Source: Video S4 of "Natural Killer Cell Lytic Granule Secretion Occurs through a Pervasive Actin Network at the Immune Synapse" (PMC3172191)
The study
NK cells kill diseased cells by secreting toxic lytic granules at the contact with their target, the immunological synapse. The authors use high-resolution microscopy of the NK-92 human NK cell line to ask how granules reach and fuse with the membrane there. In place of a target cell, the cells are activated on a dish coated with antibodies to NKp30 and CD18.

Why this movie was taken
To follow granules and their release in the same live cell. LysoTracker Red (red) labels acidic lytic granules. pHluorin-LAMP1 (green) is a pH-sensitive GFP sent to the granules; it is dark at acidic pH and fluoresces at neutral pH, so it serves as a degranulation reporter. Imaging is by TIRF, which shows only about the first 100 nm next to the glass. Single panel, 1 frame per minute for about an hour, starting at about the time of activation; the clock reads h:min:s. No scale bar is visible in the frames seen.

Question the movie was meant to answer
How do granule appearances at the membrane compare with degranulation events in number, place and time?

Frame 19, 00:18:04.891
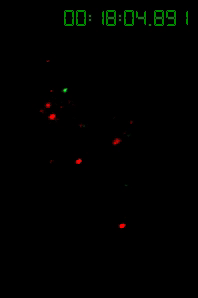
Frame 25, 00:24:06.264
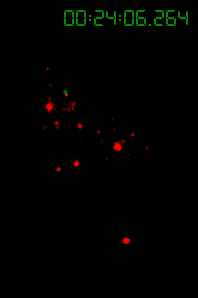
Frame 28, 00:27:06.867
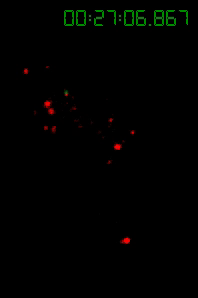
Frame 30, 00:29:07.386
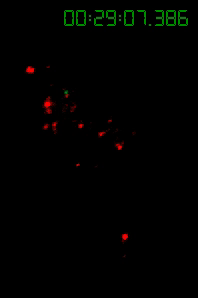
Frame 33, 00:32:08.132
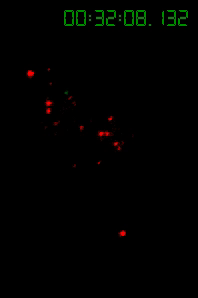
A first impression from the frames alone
A fused granule may partly re-acidify in place: pHluorin-LAMP1 halves as LysoTracker appears at almost the same spot. Seen: pHluorin stays compact, fixed and bright for about six minutes, then halves within about a minute while a small LysoTracker spot appears immediately next to it; both persist for several minutes. The gap between the two signals looks similar in size and direction to the gap at this site's own fusion (frame 17), when they probably came from one granule. A fixed channel misregistration could therefore make one mixed or re-acidifying compartment look like two neighbours. Established: NK granules can fuse incompletely, and a resealed granule can be re-acidified by its proton pump. Inference: cavicapture, with the granule kept at the site, rather than a second granule arriving. The later loss of LysoTracker without a pHluorin rise does not settle it, because the compartment could simply have lifted away.

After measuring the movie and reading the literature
Red spot appears beside a fading release site
At one spot where a killer cell had released a granule, the release signal halved just as an acidic spot appeared a fraction of a micrometre away; it happened once, and the movie cannot tell whether a second granule arrived or the first one resealed.

The tests that would decide between resealing and a second granule (bead registration, an external acid pulse, a fluid-phase dye, second-scale imaging) cannot be run on this movie. What follows is one event in one cell: of nine falls of green by half or more, at six sites, one came with a new red spot.

Seen: a granule fuses at about 16 min and its pHluorin-LAMP1 patch stays compact for six more minutes. Between frames 23 and 24 green falls from 2131 to 990 while LysoTracker, previously almost absent, appears beside it. Red flickers until frame 30 and is gone in frame 31. Saturation and bleed-through do not produce this step. The observation is confirmed.

One detail needs correcting. The later red-green gap averages about 2.5 px, against about 1.4 and 1.0 px at the two fusions in this movie. However, one granule in Video S3 keeps a gap of 1.7-2.1 px through its fusion. The gap is therefore compatible with either one mixed compartment or two neighbours.

For a second granule: eight of nine falls lack a new red spot, and five have essentially no red at all; Video S3 also ends without red. Green was lost mainly away from the red, and red left without green recovery. Lasting red arrivals occur in 11 of 1098 and any arrivals in 30 of 1358 red-free site-frames, giving roughly a 9-18% chance that one of nine falls would coincide.

Against it: that chance is still modest; the Video S3 gap; some green overlaps the red spot at up to three times the bleed-through limit; and the uncorrelated red flicker is within the range of ordinary granules, 12% of control windows being as variable.

I put a second granule at 50%, resealing in place at 25%, optical or display causes at 13% and local retrieval of LAMP1 at 12%. These odds are inference. The verdict on the reader's interpretation is that the movie cannot tell.

The paper uses this movie to count approximations and degranulations; its panels at 22 and 36 min straddle the step, and the parts I read discuss no resealing. The nearest paper opened, a review, already reports kiss-and-stay fusion in NK cells and re-acidification of retrieved granule membrane within two minutes in CTLs. The primary NK paper could not be opened. What would be new is only acid dye returning at one identified NK fusion site, and that is not demonstrated.

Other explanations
1) Part of the granule reseals and re-acidifies in place (kiss-and-stay/cavicapture): about 25%. For: opposite changes in the same minute; a gap like the one within the single Video S3 granule; green overlapping red above bleed-through. Against: green was not lost where red appeared; 8 of 9 other falls have no new red; red ends without green recovery, though lift-off would hide that.

2) Retrieval of surface LAMP1 into a new acidic vesicle next to the site: about 12%. For: LAMP1 internalisation beside granule fusion areas is reported. Against: red reaches the brightness of ordinary granules within a minute.

3) Focus, illumination, threshold or codec: about 13%. For: shifts of up to 1.5 px at frames 24-25, a total-red rise at frame 25, threshold-like black background. Against: the channels change in opposite directions, and the step is one frame before the total-red rise.

Misregistration by itself is not a cause of the step; it makes rival 1 harder to exclude.

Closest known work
Nearest opened: PMC10233144, a review stating that full fusion and kiss-and-run/kiss-and-stay occur for NK lytic granules, and that endocytosed CTL granule membrane re-acidifies within two minutes at 37 C. Same: the kinds of event and the minute scale. Left as new, if true: acid dye returning at one identified NK fusion site. That is not shown here.

PMC3831147 (opened): review saying NK granules undergo complete and incomplete fusion, perhaps aiding recycling. PMC5241346 (opened): LAMP1 internalised adjacent to the fusion area. PMC9088006 (opened): NK kiss-and-run mechanism unclear; LAMP1 and granule proteins endocytosed after activation. PMC5835143 (opened): NK92 LAMP1-pHluorin degranulation timing and counts, no resealing in the passages found. PMC4546685 and PMC11655906 (opened, no matching passage). Not openable: PMC3257049, the primary NK two-modes paper, and PMC2740634; so a prior report there cannot be excluded.

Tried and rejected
Bleed-through explaining the step: rejected, isolated red spots give green/red at most 0.11. Saturation: rejected. Rigid movement of the patch onto the red spot: rejected, best fit is scale 0.56 and 0.5 px shift. Gap proving two objects: withdrawn after Video S3. Red flicker proving independence: withdrawn, 12% of controls vary as much. The 0.25% chance figure: replaced by 1.0% and 2.2% per frame. Video S5 as a decay control: detection also picked up the printed clock; no conclusion rests on it.

